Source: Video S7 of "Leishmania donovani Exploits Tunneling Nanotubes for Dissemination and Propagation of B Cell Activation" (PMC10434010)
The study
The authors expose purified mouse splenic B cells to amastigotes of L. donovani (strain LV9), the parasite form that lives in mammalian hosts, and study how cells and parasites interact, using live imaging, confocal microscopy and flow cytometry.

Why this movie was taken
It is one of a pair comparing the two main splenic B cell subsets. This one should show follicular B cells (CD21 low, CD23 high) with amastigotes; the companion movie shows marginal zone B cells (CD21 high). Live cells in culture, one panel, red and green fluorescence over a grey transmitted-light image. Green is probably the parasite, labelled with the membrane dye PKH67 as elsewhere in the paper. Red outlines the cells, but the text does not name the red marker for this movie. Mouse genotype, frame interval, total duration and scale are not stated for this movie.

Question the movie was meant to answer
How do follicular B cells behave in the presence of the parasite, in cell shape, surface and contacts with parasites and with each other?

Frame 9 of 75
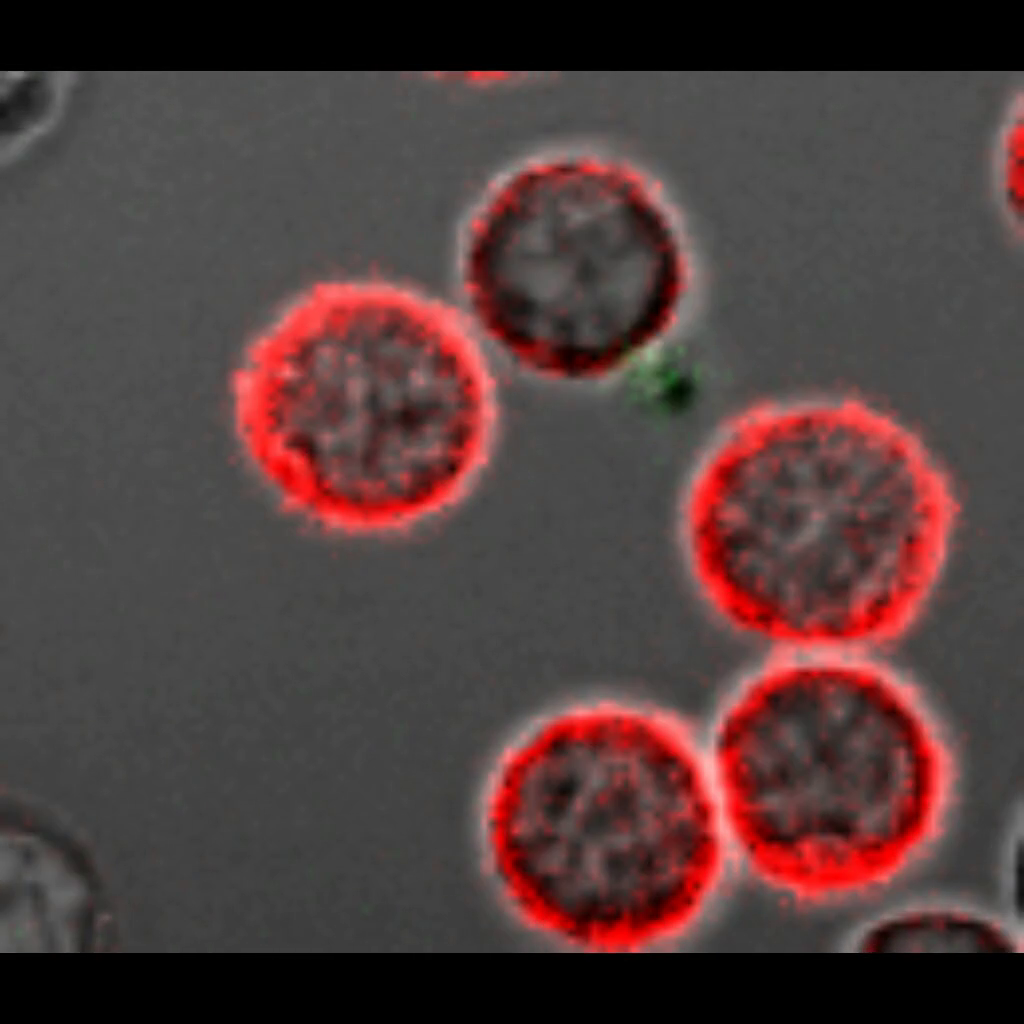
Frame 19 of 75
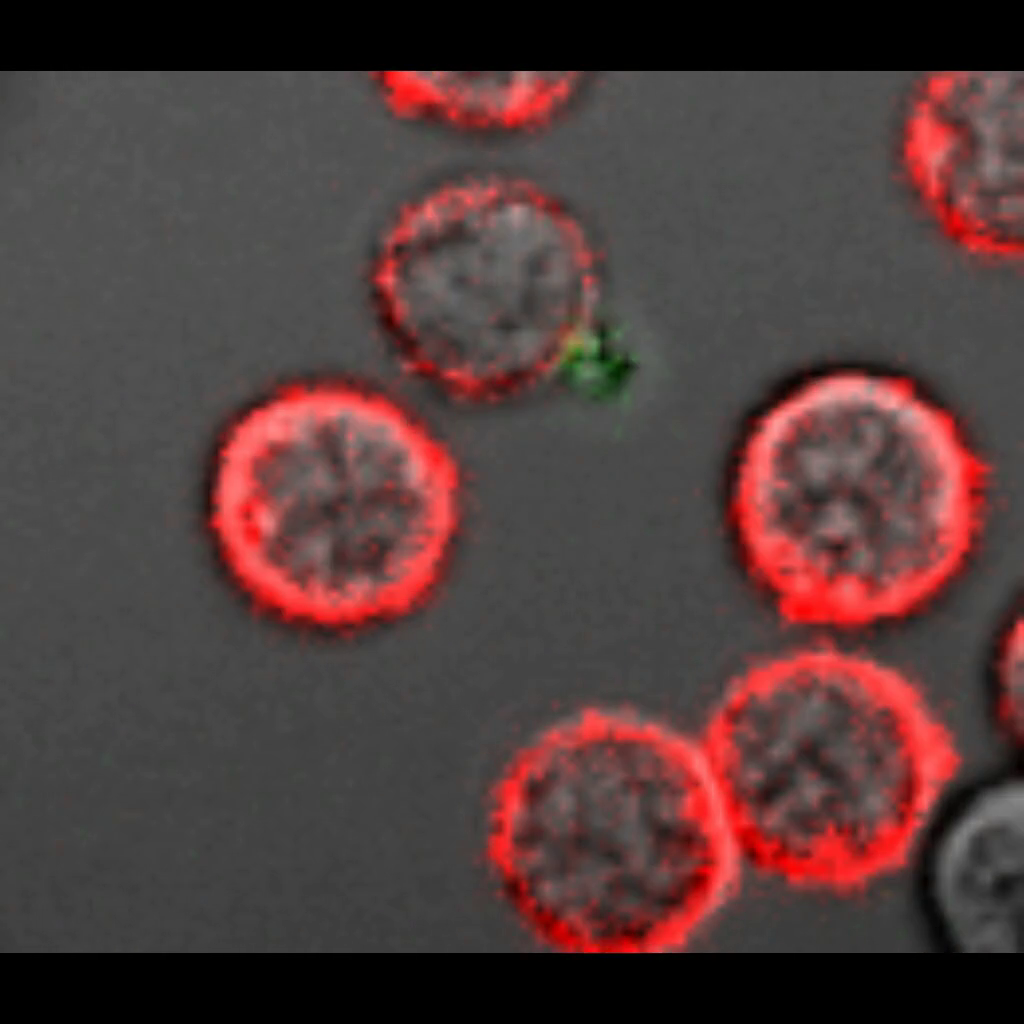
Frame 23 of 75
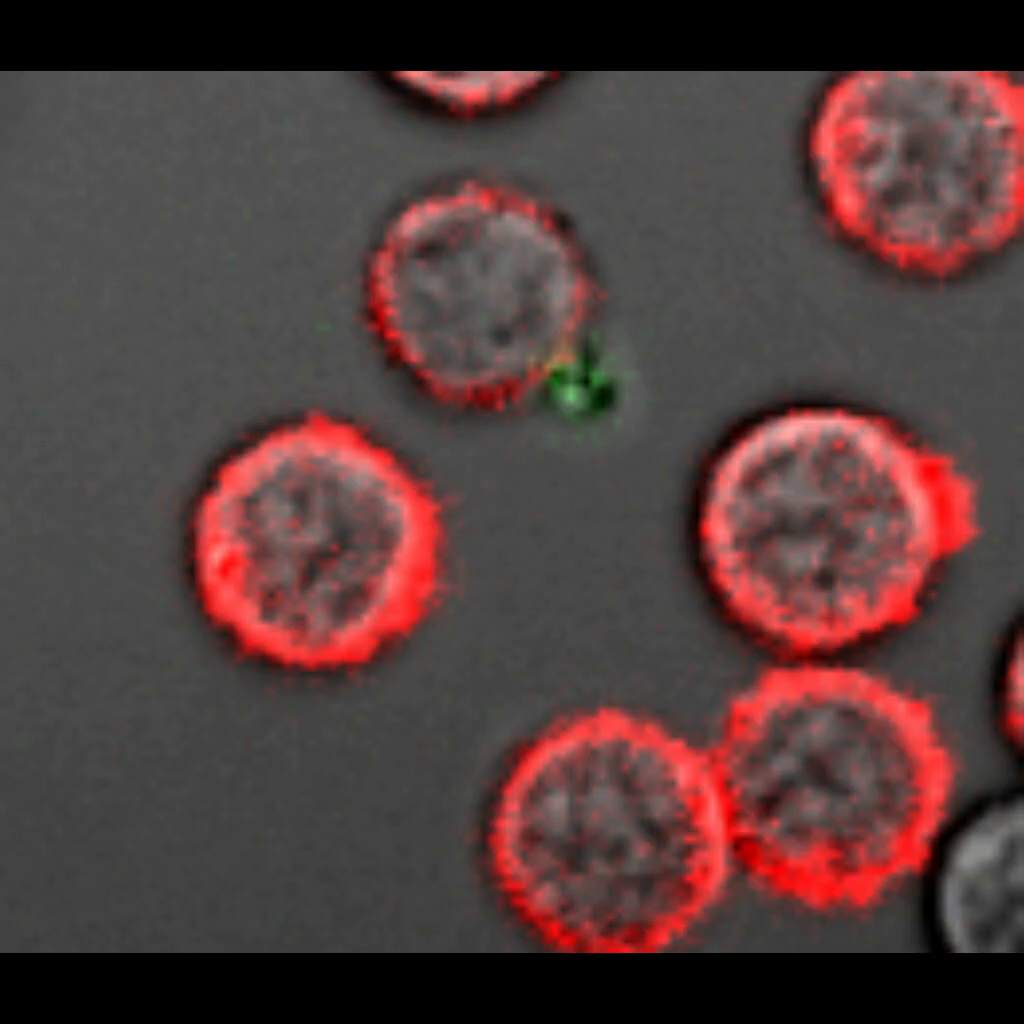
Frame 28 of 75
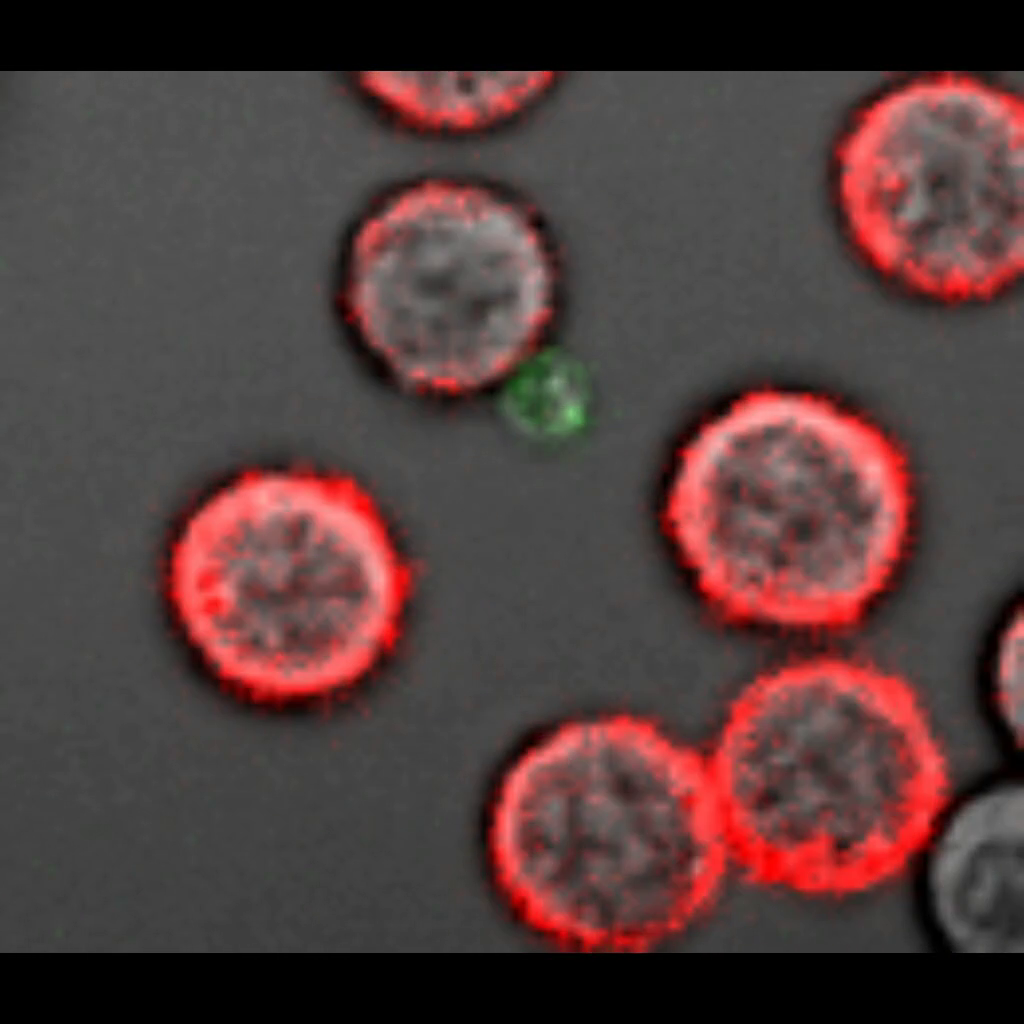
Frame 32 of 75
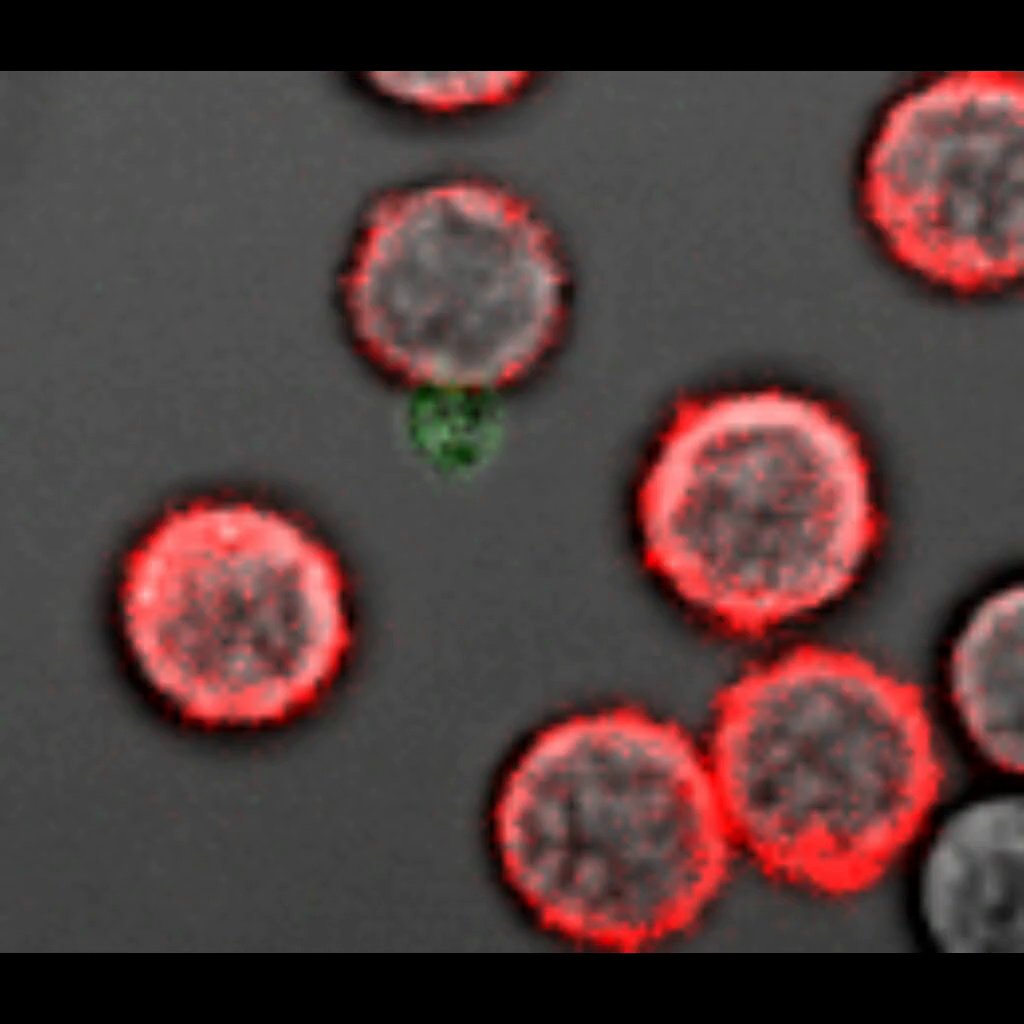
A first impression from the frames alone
The parasite-bearing cell rocks within a limited sector instead of rolling freely. Seen: the parasite travels with its host and swings to and fro only between the flank facing the other B cells and the underside. It never passes over the opposite side, and stays laterally visible beside the rim. Interior texture turns with it. Inference: the motion looks more like spinning about a roughly vertical axis than true rolling, and it is bounded. The host may be loosely tethered to the substrate, or the parasite may act as a keel or footing that limits rotation. Whether the host turns less than parasite-free neighbours is not established. A random walk with few steps could also look bounded.

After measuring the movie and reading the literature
Parasite-bearing B cell's limited turning resembles chance wandering
One B cell with a Leishmania parasite on its side turned back and forth within about 80 degrees, which is no less than a random walk at its own pace would often give, although it turned somewhat less overall than three loose parasite-free neighbours.

The first reader saw a parasite that swings to and fro on one flank of its B cell and never passes over the other side. For this one cell that is right. Tracked in all 67 frames from 9 to 75, the parasite's bearing stays between 14 and 95 degrees and its distance from the host centre holds at 143 +/- 5 pixels. The host's interior texture, registered without using the parasite, turns by the same amounts (r about 0.9, slope about 1). Cell and parasite turn together.

The inference of a limit, from a tether or a parasite keel, is not supported. Angular displacement grows roughly linearly up to about 20 frames, at 66 square degrees per frame. A free random walk at that rate covers a median of 91 degrees, and a range of 81 or less occurs 35% of the time. What was not done matters: I did not simulate tethered walks, so a weak restoring force could have been missed, and displacement at lag 40 falls without having been tested against the null.

The neighbours give a mixed answer. On single-frame steps and total range, the host turned less than 3 of 3 loose parasite-free neighbours (step SD 8.2 against 10.0, 10.9 and 12.8 degrees; range 78 against 102-132 in frames 29-75). Over three frames, registered directly, it is mid-range (median 12 against 16.5, 9 and 12). Poorer registration of the stained neighbours may explain the difference, but I did not measure that. A loose MZB cell without a parasite has steps of 7.2 degrees at an unknown interval. Two neighbours in lasting contact turn little (3.4, 2.4), but so does an MZB cell with no visible contact (2.3), so contact is not shown to be the cause. The host drifts over 200 pixels, which argues against a firm tether.

A narrower idea survives weakly: the pair spins about the vertical without rolling. Isotropic rotation would rarely keep the parasite so constantly beside the rim (P 0.015-0.046), but a floor alone raises this to 0.26-0.34. Host texture outlasts that of the loose neighbours, but once red overlay is masked the order is mixed. The parasite's place behind the drifting cell is no better than chance.

No replicate pair was seen in 5 other movies. The source passages read, Figs 2 and 3 and the supplement text do not report turning. The motion is most likely ordinary, from one cell, and scores low.

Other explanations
1. Tether to the substrate or parasite keel bounding in-plane turning, about 12%. FOR: the angle never leaves an 81-deg sector; MSAD levels at lags 25-30 and falls at 40; smaller steps and range than 3 of 3 loose neighbours. AGAINST: range and MSD30/MSD4 are ordinary for a free walk; 3-frame turning is mid-range; the host drifts more than 200 px. Weak restraint is not excluded.

2. Attached parasite suppresses out-of-plane rolling, about 10% (can coexist with the best explanation). FOR: the constant radius has P = 0.015-0.046 under isotropic rotation without a floor; host texture survives better than in 3 of 3 loose neighbours (NCC 0.84 against 0.58, 0.64, 0.69 at lag 3). AGAINST: a hard floor raises P to 0.26-0.34, and out-of-plane steps of 5-6 deg are compatible even without one at P 0.11-0.28. The host interior is free of red, loose neighbours are not. With red masked (inner disc, lag 3) host 0.82 exceeds right and topR (0.76, 0.76) but not left (0.90); at lag 10 it exceeds only topR (masking biases scores up). Contacting botR, 23% red, also scores 0.84 at lag 3.

3. Parasite kept at the rear of a moving cell, under 3%. Mean cosine to the rear is 0.57 over 8 frames, equalled by 26% of circular shifts; 3 of 3 loose neighbours also drift left.

4. Contact with another cell restrains the host, under 3%. By eye the host is close to the left neighbour only around frames 7-15. Two neighbours in lasting contact turn little (3.4, 2.4 deg), but an MZB cell with no visible contact also turns little (2.3 deg, cut by the image edge), so contact is not shown to be the cause.

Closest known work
PMC10434010 (source, opened by passages) is the nearest and the only paper I opened. Same: amastigotes on FoB, this very movie. Differs: it does not, in the passages read, discuss turning. Left as new: only turning measurements for one host and its neighbours, no established effect.

Seen only as search openings, not opened: PMC4686856 (boundaries constrain the orientation of active Janus spheres; colloids, not cells), PMC12198726 (simulated bottom-heavy Janus particle near a wall), PMC4339978 (L. infantum amastigotes and human B cells). Searches for rotation of cells or lymphocytes with an attached particle gave no direct match; a search of titles and abstracts is not proof of absence.

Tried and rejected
First texture-rotation script gave no output; rewritten. Out-of-plane rolling read from texture loss: not usable as evidence, because red overlay differs between host and neighbours and masking it gives mixed order. Radius constancy: significant only without a floor. Parasite trailing behind the moving host: no better than circular shifts. Cell contact as the cause of little turning: withdrawn, since an MZB cell without visible contact also turned little. Other movies as replicates: no stable single-cell amastigote pair seen.

